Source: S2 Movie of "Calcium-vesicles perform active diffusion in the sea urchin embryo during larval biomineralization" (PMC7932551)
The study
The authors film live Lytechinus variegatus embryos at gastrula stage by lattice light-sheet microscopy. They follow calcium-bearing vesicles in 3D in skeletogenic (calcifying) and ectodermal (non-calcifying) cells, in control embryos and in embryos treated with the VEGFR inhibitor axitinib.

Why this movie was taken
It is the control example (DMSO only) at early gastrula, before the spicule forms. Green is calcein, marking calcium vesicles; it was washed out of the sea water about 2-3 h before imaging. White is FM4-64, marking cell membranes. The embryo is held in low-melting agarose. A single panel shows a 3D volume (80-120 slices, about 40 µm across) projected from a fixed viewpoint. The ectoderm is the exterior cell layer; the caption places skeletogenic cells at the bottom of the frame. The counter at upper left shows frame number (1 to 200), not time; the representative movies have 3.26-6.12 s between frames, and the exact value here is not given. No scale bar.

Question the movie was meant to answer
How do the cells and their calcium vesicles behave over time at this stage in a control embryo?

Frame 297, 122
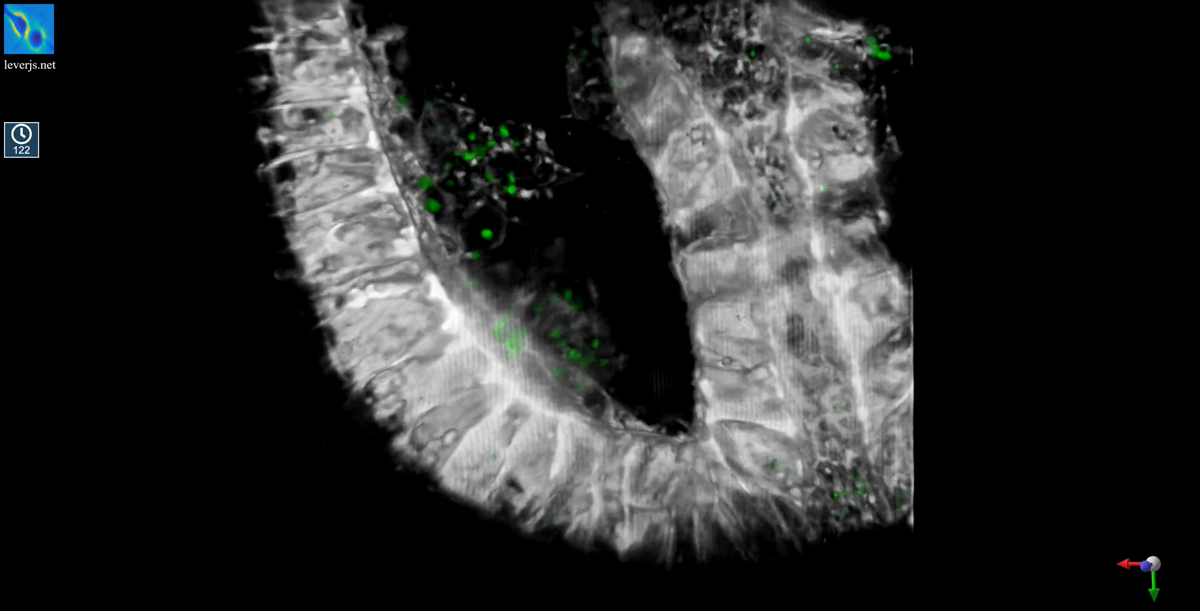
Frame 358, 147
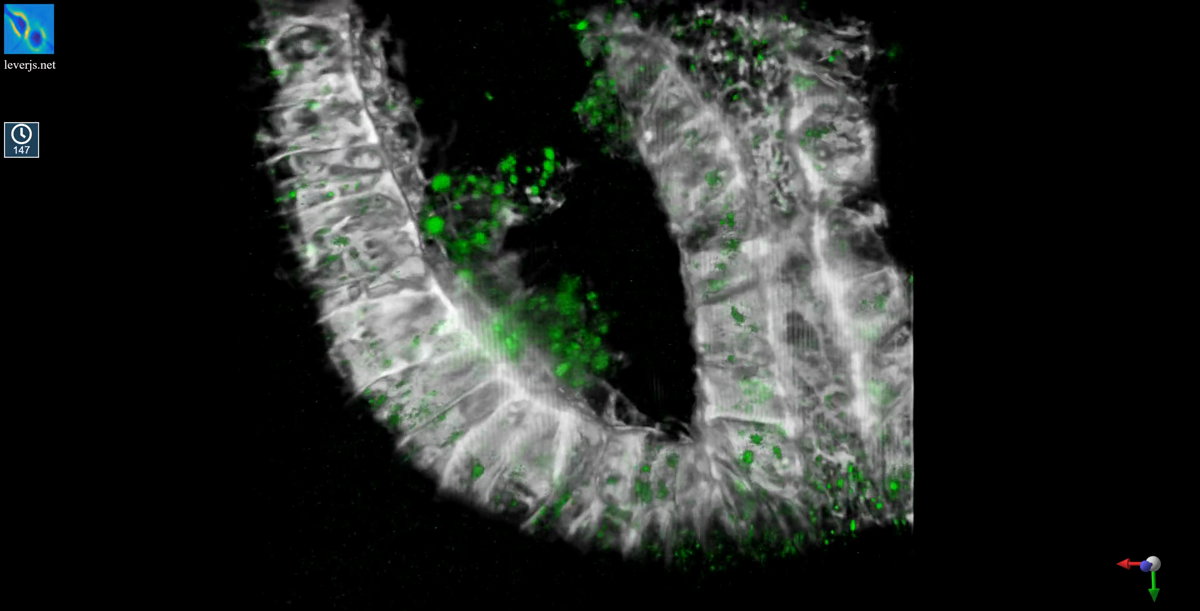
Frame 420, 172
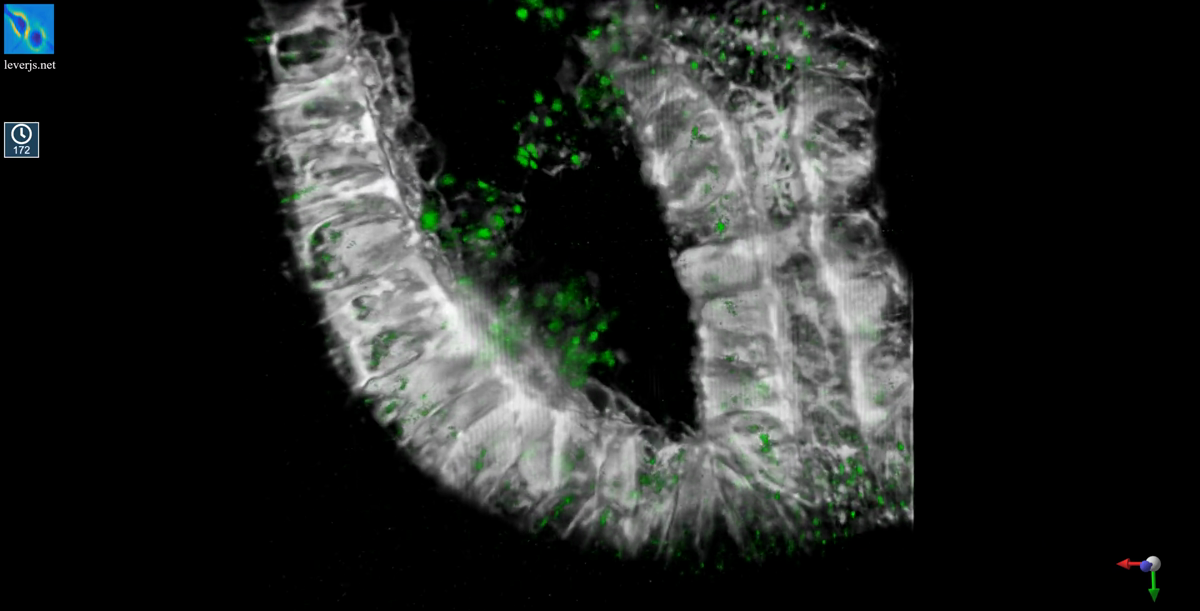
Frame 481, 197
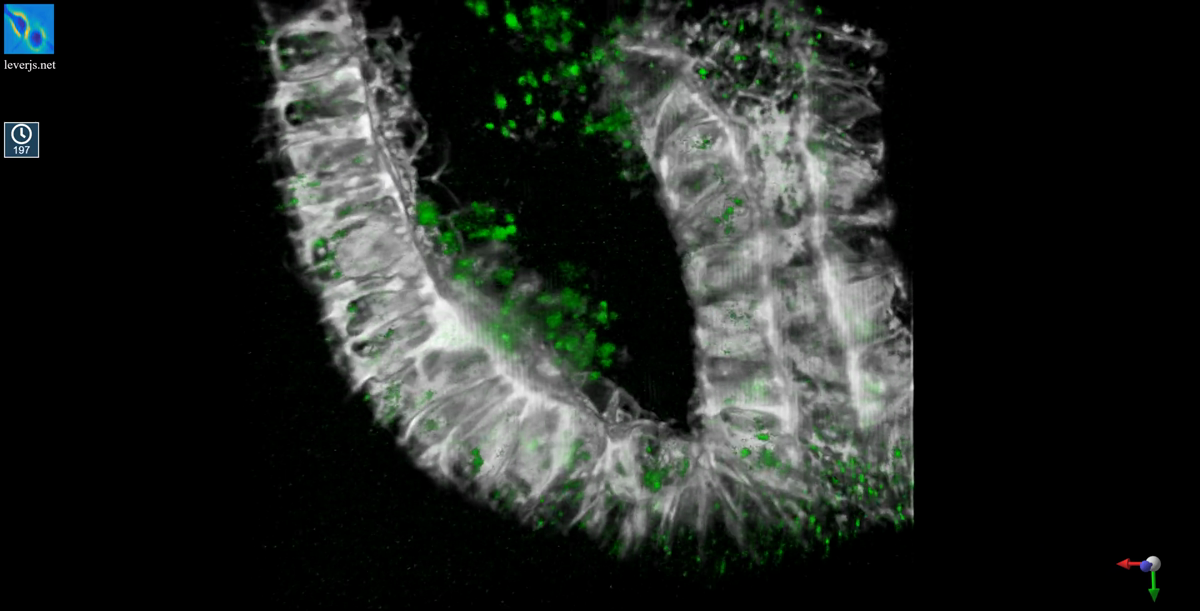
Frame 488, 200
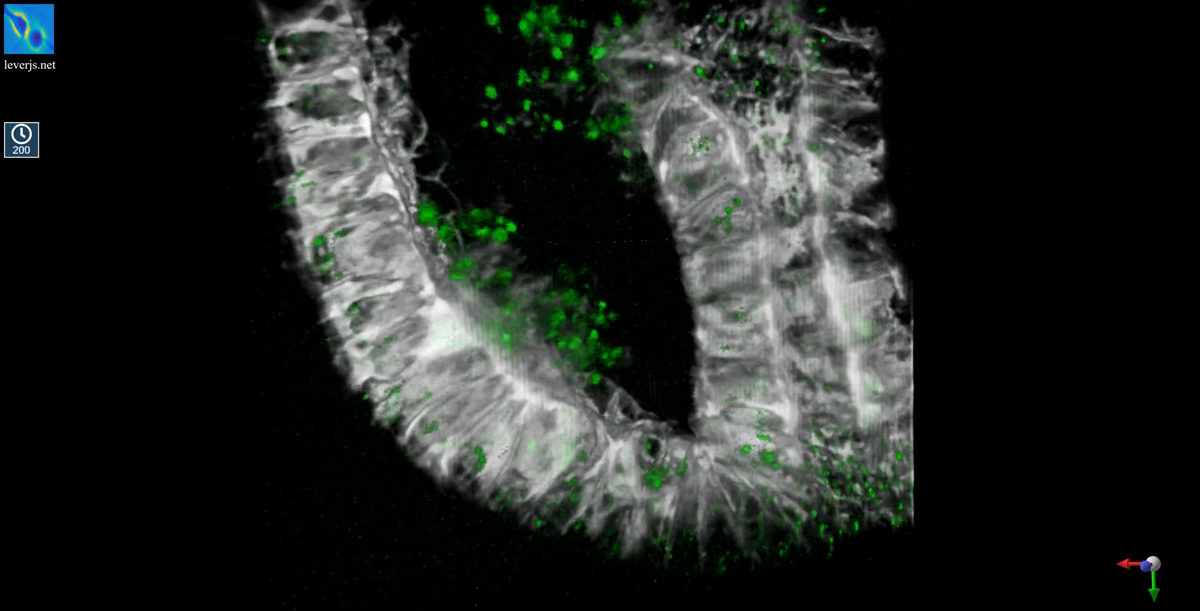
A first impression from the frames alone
Two large calcium vesicles move steadily apart in opposite directions along the ectoderm's basal surface. Seen: at frame 321 the pair nearly touch, and the gap then widens through frames 334, 348, 358 and 376, reaching roughly three times its starting size. It holds at 390 and 404. One vesicle goes up the wall and the other down, while the ectoderm beside them shifts far less. Earlier notes stressed only overlap followed by separation, with no consistent direction. A sustained opposed movement is not jostling, and shared tissue drift cannot pull two neighbours opposite ways. Inference: they may sit in two mesenchymal cells parting along the wall, or at opposite ends of one spreading cell, or be carried on cytoskeletal tracks. The first two would still be cell-borne motion, the third transport inside the cell.

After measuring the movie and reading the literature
Two large vesicles part, mostly by one moving
In one live sea urchin embryo two large calcium vesicles that overlapped in the view came to lie about four times farther apart within roughly two minutes, mainly because one slid along the wall and later turned back; a few other vesicles there travel as far, but so large a parting of two neighbours is uncommon.

Untested points first: the movie is a fixed projection, so depth, cell ownership and force-generating machinery cannot be read from it. Everything below concerns one pair in one embryo.

Two large calcein-filled vesicles sit beside the basal face of the ectoderm. The paper's Fig 2A, taken from this movie, labels their cluster non-skeletogenic mesoderm, so these are probably not spicule-making cells.

The separation is real. Between clock 132 and 152 the distance between centres rises from 14.5 to 56 px, with 18 of 20 steps increasing, while the neighbouring ectoderm moves 1.3 px or less. Using the scale bar of Fig 2A I estimate 1.7 to 6.5 µm in one to two minutes. The gap then holds through clock 165.

'Steadily apart in opposite directions' does not hold. The lower vesicle moved 30 px down, the upper 12 px up, and for 13 of the 20 ticks the upper one was parked. After clock 152 the lower one turned round and moved up 16 px, in the same direction as its neighbour. Nor was frame 321 a beginning: the pair had been about 20-24 px apart before and overlapped twice in projection.

Is it unusual? Single excursions this long are not: 19 of 78 tracks in the region, or 3 of 50, 7 of 46 and 5 of 39 with three stricter rules, go as far. The straightness is less common (2-3 tracks under strict rules move 30 px or more at net/path 0.65 or above), and the parting is near the extreme: 1 of 50 neighbouring pairs matched it, and that one includes the upper vesicle. Strict linking left only 5-8 pairs, too few to judge. This corrected an earlier measurement that made the event look commoner. In other movies, a parting of 40 px or more appeared once, in S4, unconfirmed by eye.

What moves the vesicles is inferred. Speed is far below motor-driven transport. From about clock 145 a wall-attached membrane lies between them in projection, so two cells or processes are possible. Vesicles to the right of the lower one, and that membrane, barely moved, which speaks against simple carriage if they share a cell. I favour independent vesicle movement, perhaps helped by cell-process motion, at about 55%.

The paper reports mobile, undirected vesicles and individually moving non-skeletogenic cells, but tracked only the first 50 frames and does not show this pair. What is left as new is a single late example. The original stack with segmented membranes would settle it.

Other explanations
(a) A membrane separates the vesicles (two cells or processes), whose relative movement adds to the parting: about 45%, compatible with the main explanation. For: from about clock 145 a Y-shaped membrane rooted on the wall near (430,185) lies between them in projection; Fig 2A labels the cluster NSM. Against: at clock 123 the strand lies to the right of both; a projected line need not be a partition.
(b) Both carried passively by cells parting or by one cell spreading, without independent vesicle motion: about 25%. For: the parting is large and straight for this movie. Against: two vesicles to the right of the lower one moved only +0.15 and -0.58 px per tick against its +1.5, and the wall-attached membrane stayed in place; but those vesicles may lie in another cell.
(c) Opposed motor transport along tracks: about 8%. For: the lower run is fairly straight. Against: slow, staggered, reversing; no cytoskeletal marker.
(d) Motion in depth or rotation making much of the gap: about 10% as the main cause. Untestable here; vesicles do pass over one another in the view.
(e) Drift or display artefact: about 2%. Ectoderm drift 1.3 px or less.

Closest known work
PMC7932551 (opened; the source): same movie and general behaviour (mobile vesicles, broad directionality spread, individually moving NSM cells). Left as new: only a measurement of one NSM vesicle pair late in the movie, outside the analysed frames. PMC4996649 (opened, passages): pigmented immunocytes, an NSM lineage, migrate to the ectoderm and keep extending filopodia; supports mobile cells at this surface. It has no calcein and no vesicle tracking, and the cells here are not identified as pigment cells. PMC5986267 (seen in search only): bicarbonate transport in calcifying cells. Six searches found no paper on paired vesicle separation in this tissue.

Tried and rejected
Rejected: ectoderm drift (three patches), symmetric opposed motion (interval displacements), sustained directed motion (lower vesicle reverses). Display rescaling changes size, not centroids. Weakened on re-test: my first claim that other pairs part by 43-45 px; with centroids and stricter links the only comparable pair involves the upper vesicle, and the pair null collapses to 5-8 pairs. My first claim of 26% of tracks with equal excursions becomes 6-15% with strict linking. Limits: the upper track is unreliable at about clock 168-174 and after 178; before clock 128 the tracker merged both vesicles, so the earlier gap comes from a two-peak measurement; clock 177 has almost no displayed green. The first drift script failed and S9 could not be tracked.

